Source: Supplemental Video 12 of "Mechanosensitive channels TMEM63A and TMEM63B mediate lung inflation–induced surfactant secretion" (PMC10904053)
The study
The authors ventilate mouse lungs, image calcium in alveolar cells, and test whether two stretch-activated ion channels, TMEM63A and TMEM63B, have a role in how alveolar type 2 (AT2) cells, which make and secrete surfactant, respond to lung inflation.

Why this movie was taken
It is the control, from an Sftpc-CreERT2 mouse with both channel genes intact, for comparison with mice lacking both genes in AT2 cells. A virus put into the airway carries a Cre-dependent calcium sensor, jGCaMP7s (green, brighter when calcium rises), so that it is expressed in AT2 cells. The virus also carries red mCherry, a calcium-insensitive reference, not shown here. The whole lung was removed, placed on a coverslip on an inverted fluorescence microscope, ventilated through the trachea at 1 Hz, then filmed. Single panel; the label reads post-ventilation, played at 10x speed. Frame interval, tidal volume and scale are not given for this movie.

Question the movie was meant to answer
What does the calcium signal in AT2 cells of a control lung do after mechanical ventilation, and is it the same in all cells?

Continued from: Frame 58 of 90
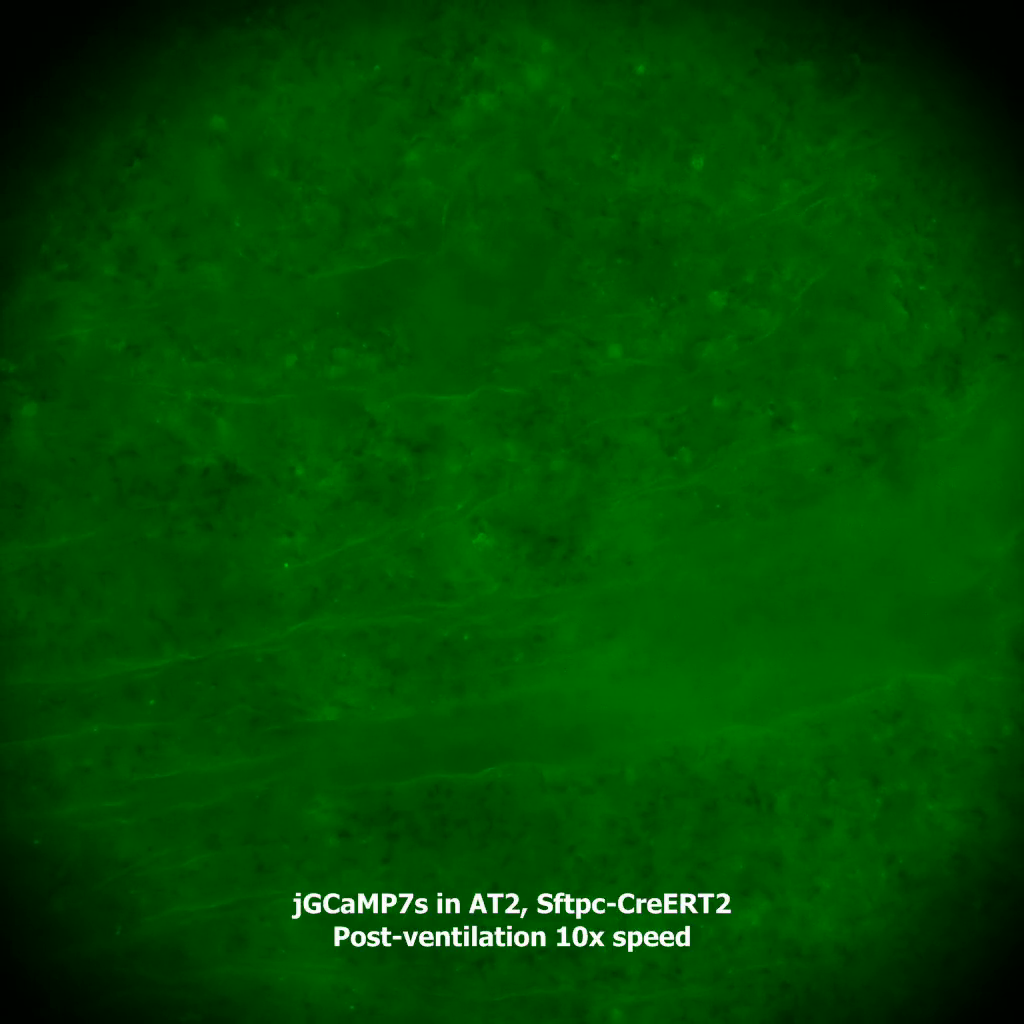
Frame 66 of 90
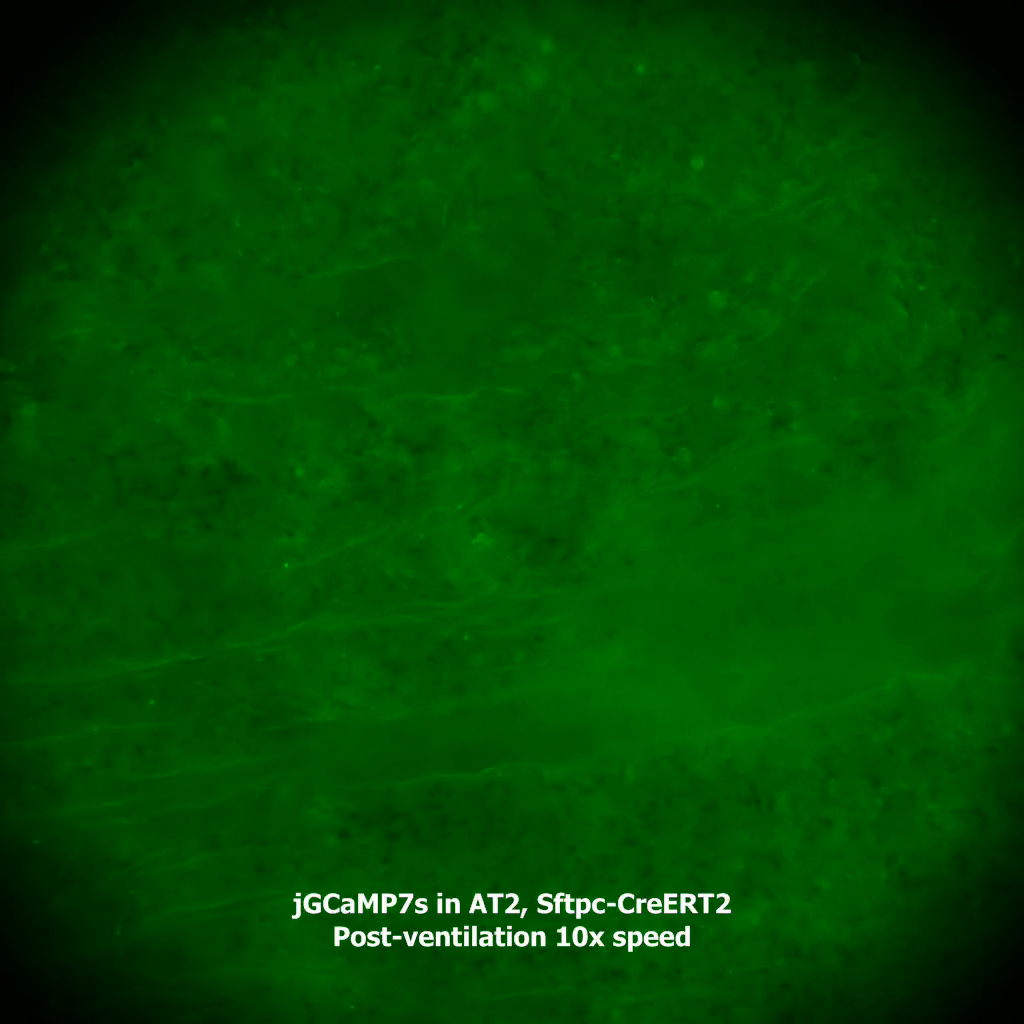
Several AT2 cells are now on the falling side of their calcium transients, and no strong new one starts. The cell to the right along the mid-field level holds its jGCaMP7s signal for the first few frames and then drops by about a third. The cell above the mid-field fibre and the one toward the upper edge, which rose nearly together, lose roughly a third to a half of what remained. Extrusion and re-uptake into the ER have probably overtaken release and entry, with slow sensor unbinding stretching the tails. The left-margin cell that lit up at the end of the last interval falls least and is still clearly bright.

Because the later-rising cells also fall later, their transients look shifted in time rather than prolonged, which fits each cell ending its own event. A weak, delayed relay between cells remains possible.

The upper-left cell loses contrast too, and a cell low in the left half finishes the rise it began in the previous interval. Only a dim mid-field cell and the compact cell near the upper edge gain a little. Other bright bodies and the fibres persist, so a focus change is unlikely. Activity is in a lull rather than at an end.

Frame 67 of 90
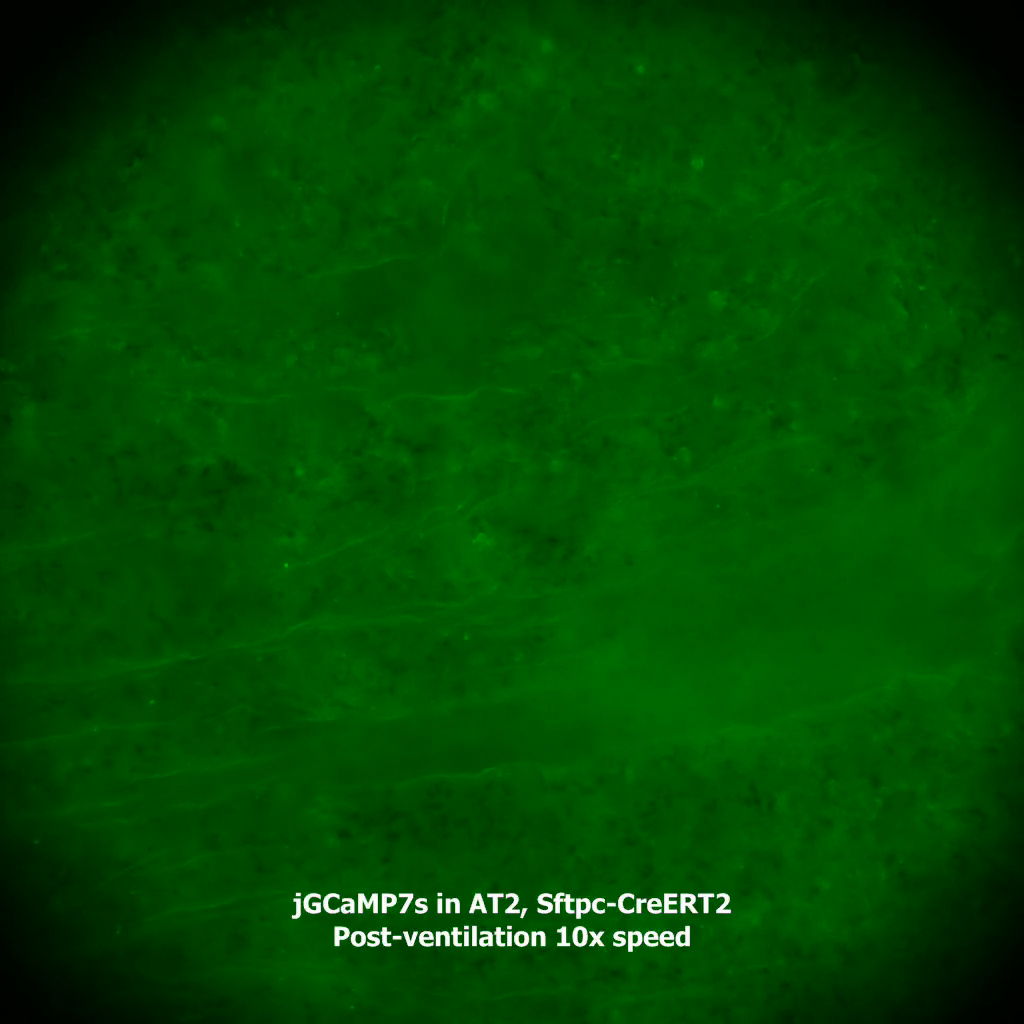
The lull among the labelled AT2 cells begins to break within this single step. A cell near the right margin of the lung field, almost lost in the tissue until now, more than doubles its small jGCaMP7s contrast, and a dim mid-field cell below the fibre brightens for what appears to be the third time. Both changes are modest and must persist to count as full transients. The fibres hold their position and focus, so neither cell drifted into view; calcium entry or store release has probably just started to exceed clearance.

Meanwhile the recently active cells keep fading: the one at the right of mid-field and the left-margin cell each lose more signal, with pumps presumably still clearing calcium. New starts thus overlap with the tails of earlier events, as expected if cells fire independently. Whether the steady bodies are resting AT2 cells rich in sensor or autofluorescent macrophages is still undecided.

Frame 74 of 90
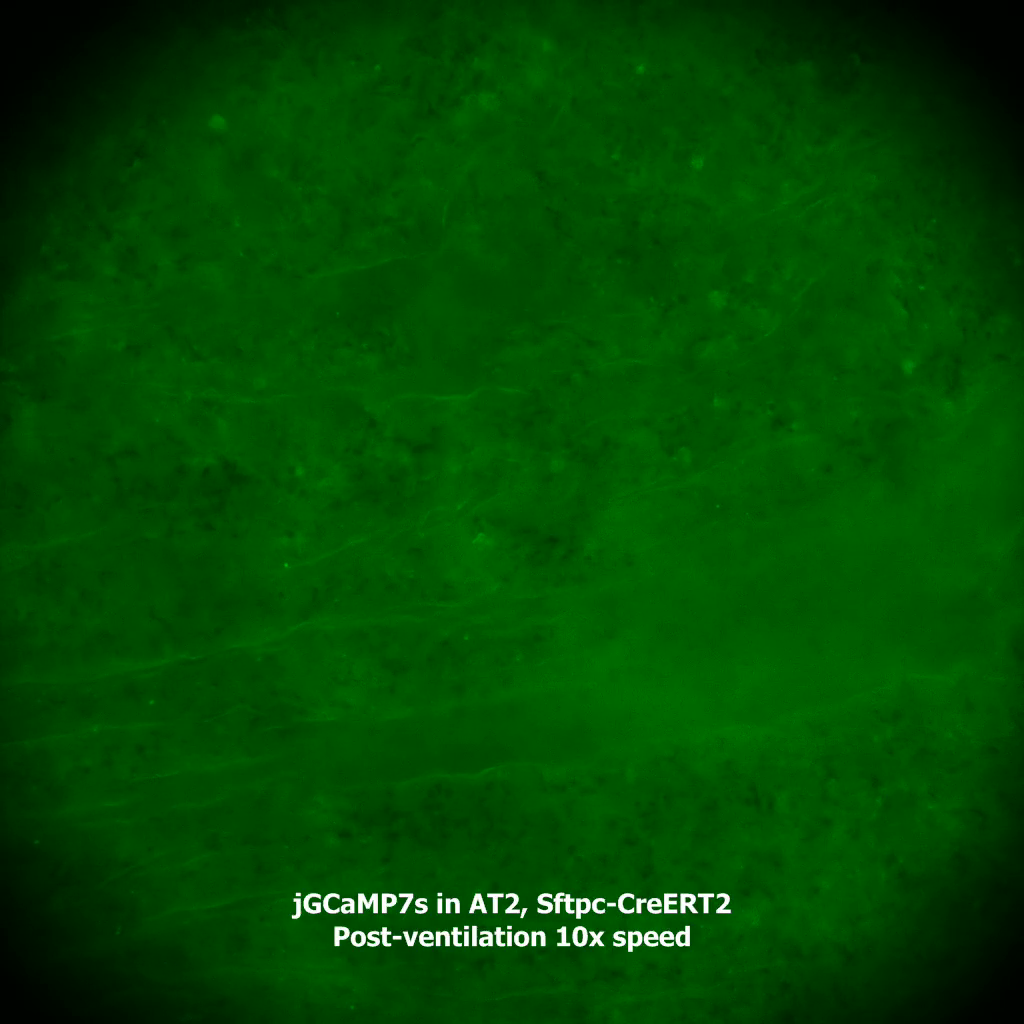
Two AT2 cells stand out with strong calcium rises, again with no visible stretch. The one near the right margin of the lung field, which had just begun to brighten, more than doubles its contrast again within about three frames and stays bright. The upper-left cell, by now only a faint body, rises at about the same moment and is still clearly visible at the end. Calcium entry or store release is probably still offsetting the pumps, or slow jGCaMP7s unbinding is holding the signal up. The fibres and nearby bodies stay in place, so neither cell drifted into focus.

The upper-left cell is the same one that was bright when filming began and then dimmed, so its calcium has probably risen again. A dim cell just above the mid-field fibre also rises modestly, apparently for the third time. The two strong rises fall on opposite sides of the field with no wave of signal between them. Coincident, independent firing is therefore more likely than a local relay, though unlabelled cells could hide one. Many labelled bodies remain steady, so the response still differs from cell to cell.

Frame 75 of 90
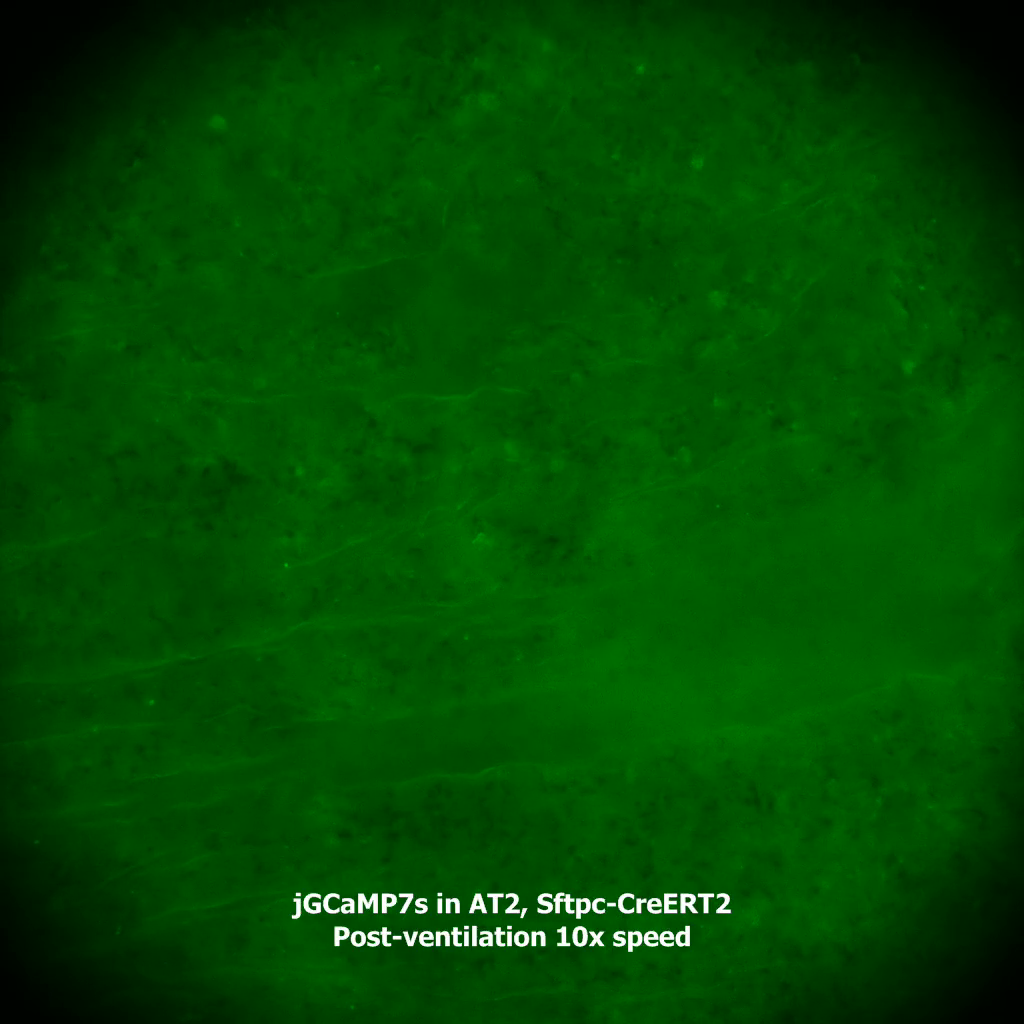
One AT2 cell near mid-field, between two pleural fibres, begins a new calcium rise: it was barely separable from the tissue and now stands out as a compact body with more than twice the contrast. The fibres and adjacent bodies stay in place and focus, so it was not carried into view. A rise within one step fits a burst of store release or channel entry outrunning the pumps, though it must persist to count as a full transient. It is not the cell above the fibre that fired twice before. It lies below the fibre and has brightened modestly at least three times already, so this is its fourth apparent episode and it looks like a repeatedly active cell.

The right-margin and upper-left cells both look slightly dimmer, perhaps as clearance starts to overtake calcium supply, while the rounded cell near the upper edge does not change. With no visible wave from the two cells already active, the mid-field onset fits scattered, independent firing, though a delayed relay through unlabelled cells remains possible.

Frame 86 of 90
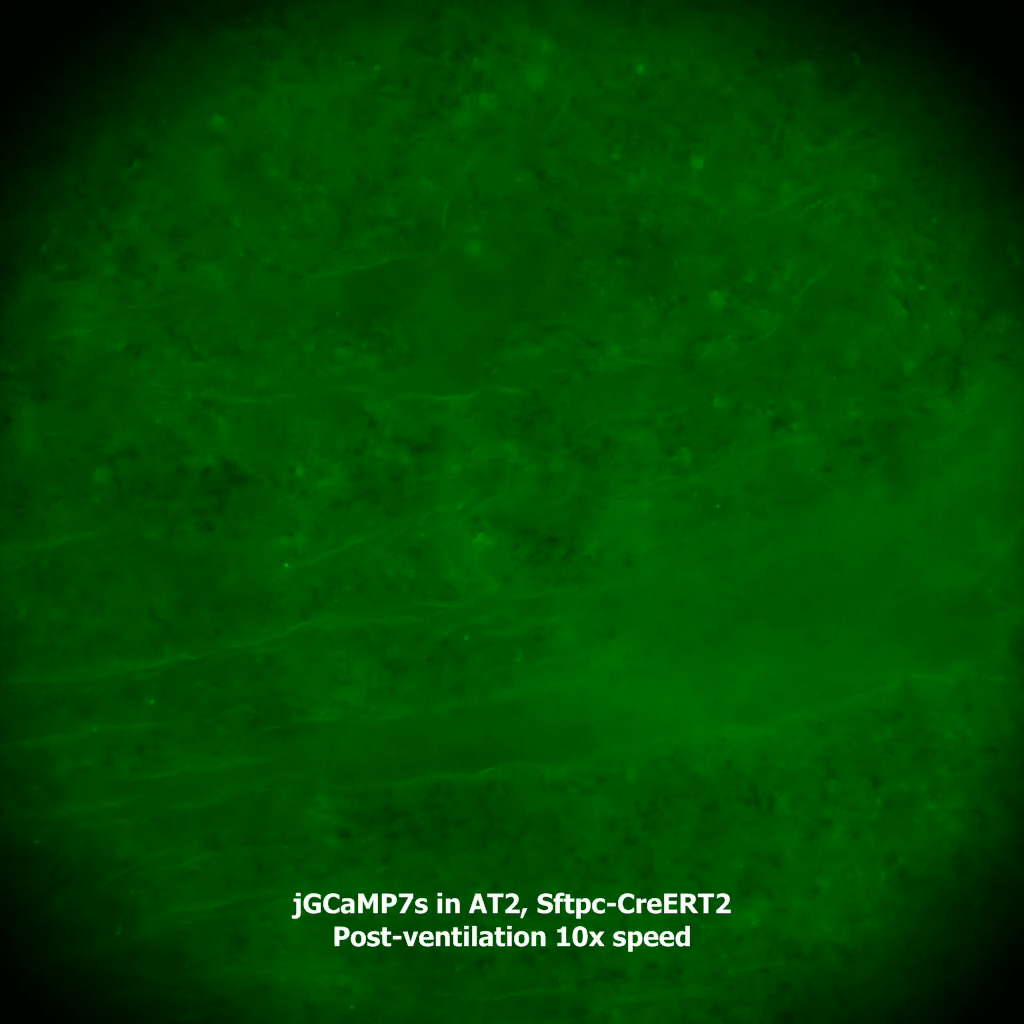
Calcium activity passes from one set of AT2 cells to another, again without visible stretch. The right-margin cell falls to about half its contrast, and the mid-field and upper-left cells fade by a third or less, so clearance has probably overtaken calcium supply in all three although none is yet back to its starting level. The mid-field rise lasts for many frames and so was a real transient.

Meanwhile a cell near the left margin brightens within the first few frames and stays visible to the end. It is a fourth separate cell on that side, below the three that were active before, and had not lit up until now. At about the same time, the rounded cell near the upper edge, one low right-margin cell and the cell at the right of mid-field brighten modestly; all have risen or been brighter before, so they are probably repeating. Late in the interval another cell lights up above mid-field, near a short pleural fibre, and stays visible. The fibres do not move, so none drifted into view.

Onsets in separate places, with no wave between them, favour independent firing, perhaps with each cell's stores refilling between bursts. The continuing starts show that activity has not run down, but its link to ventilation remains inferred without a pre-ventilation baseline.

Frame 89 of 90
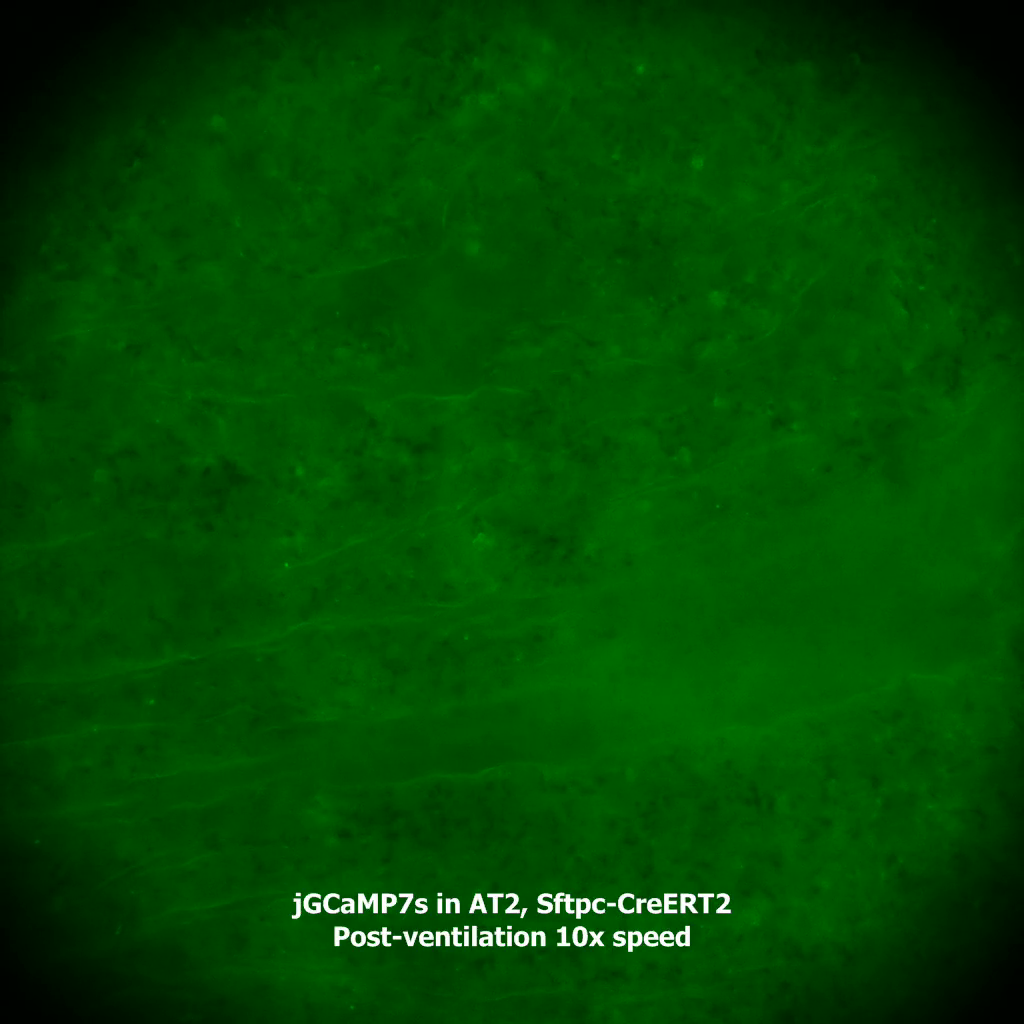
The latest left-margin AT2 cell is probably past its calcium peak: its jGCaMP7s signal weakens a little but remains well above its starting level, as expected if pumps have begun to clear calcium faster than it is supplied. The cell above mid-field, near the short pleural fibre, stays as bright as before, so its later rise has not yet run its course, although slow sensor unbinding could hold the signal up after calcium starts to fall. Near the upper edge, a small cell beside the rounded one brightens faintly, so new rises are still starting as filming ends. The fibres stay still.

Across the movie, then, the answer to the second question is no: AT2 cells rise and fall at their own times, several of them more than once, while many labelled bodies stay steady. Differences in calcium stores, channel activity or local strain during ventilation could explain this, but none is measured here. A role for TMEM63A/B needs the comparison with knockout lungs, and a ventilation trigger needs a pre-ventilation baseline.

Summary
AT2 cells store surfactant in lamellar bodies; in live mouse alveoli, a brief hyperinflation sets off calcium oscillations in them and surfactant is secreted (PMC9529882). This control lung keeps producing calcium transients after ventilation has stopped. At the start a left-edge cell rises further (frames 2–3) and then decays, while a rounded upper cell and an upper-left cell fall. A cell above the mid-field fibre fires at frame 15 and again at 52. A separate left-margin cell fires at 27, two low right-margin cells at 40–43, a group at 49–58, right-margin and upper-left cells at 67–70, and others at 75–87. Sixteen rises are strong, at about fifteen places, with many weaker ones. Rises are abrupt and falls slower, halving about 8–14 frames after onset, which fits entry or store release followed by pump clearance, with slow sensor unbinding. The fibres do not move, which argues against tissue motion. The image renews only about every third frame, so onsets closer than that cannot be ordered, and real times are unknown because the frame interval is not given.

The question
The movie answers partly. After ventilation, calcium in some AT2 cells rises and falls in scattered, reversible transients, and the cells do not behave alike: frames 3, 16, 28, 53, 58, 71, 78 and 86 show different cells active, several recur, and many bodies stay steady. New rises continue to the end. The responding fraction is unknown, because without mCherry neither dim AT2 cells nor autofluorescent macrophages can be identified. The tissue glow dims by about 15%, probably from bleaching, so slow losses are weaker evidence than new rises. Without a pre-ventilation baseline, the movie cannot show that ventilation caused the activity. In the companion double-knockout movies, one inflatable and one collapsed lobe, the same search finds one and no strong rises. That agrees with a role for TMEM63A/B, but it is one field each and sensor expression is not matched.

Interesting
1. Individual cells fire repeatedly. The cell above the fibre has two clear transients (frames 15 and 52), and a dim cell below it rises near 12, 29, 46 and 75. The upper-left cell is bright at 1, dim at 66 and bright again at 70–74. Recurrence could reflect store refilling or lasting channel activity. I am confident of it for the first cell and fairly confident for the others, not of the mechanism. Longer filming with mCherry ratios, store depletion or calcium-free perfusate would test it.

2. Transients differ more clearly in size than in length: the left-margin cell's is larger than the mid-field cell's first one, but both halve about 8 frames after onset. Size could reflect sensor level as much as calcium. Confidence is good for the measurement and low for its meaning. A lower-affinity ratiometric sensor imaged with a lamellar-body fusion dye would help.

3. Cells sometimes start together, as at frames 49, 52 and 58. Yet across the movie onsets are no more bunched in time, and nearby cells start together no more often, than chance predicts. Independent firing is therefore the simplest reading, though a weak relay through unlabelled AT1 cells or released ATP is not excluded. Confidence is moderate. Faster imaging, calcium sensors in AT1 cells, and gap-junction or purinergic blockers would separate these.

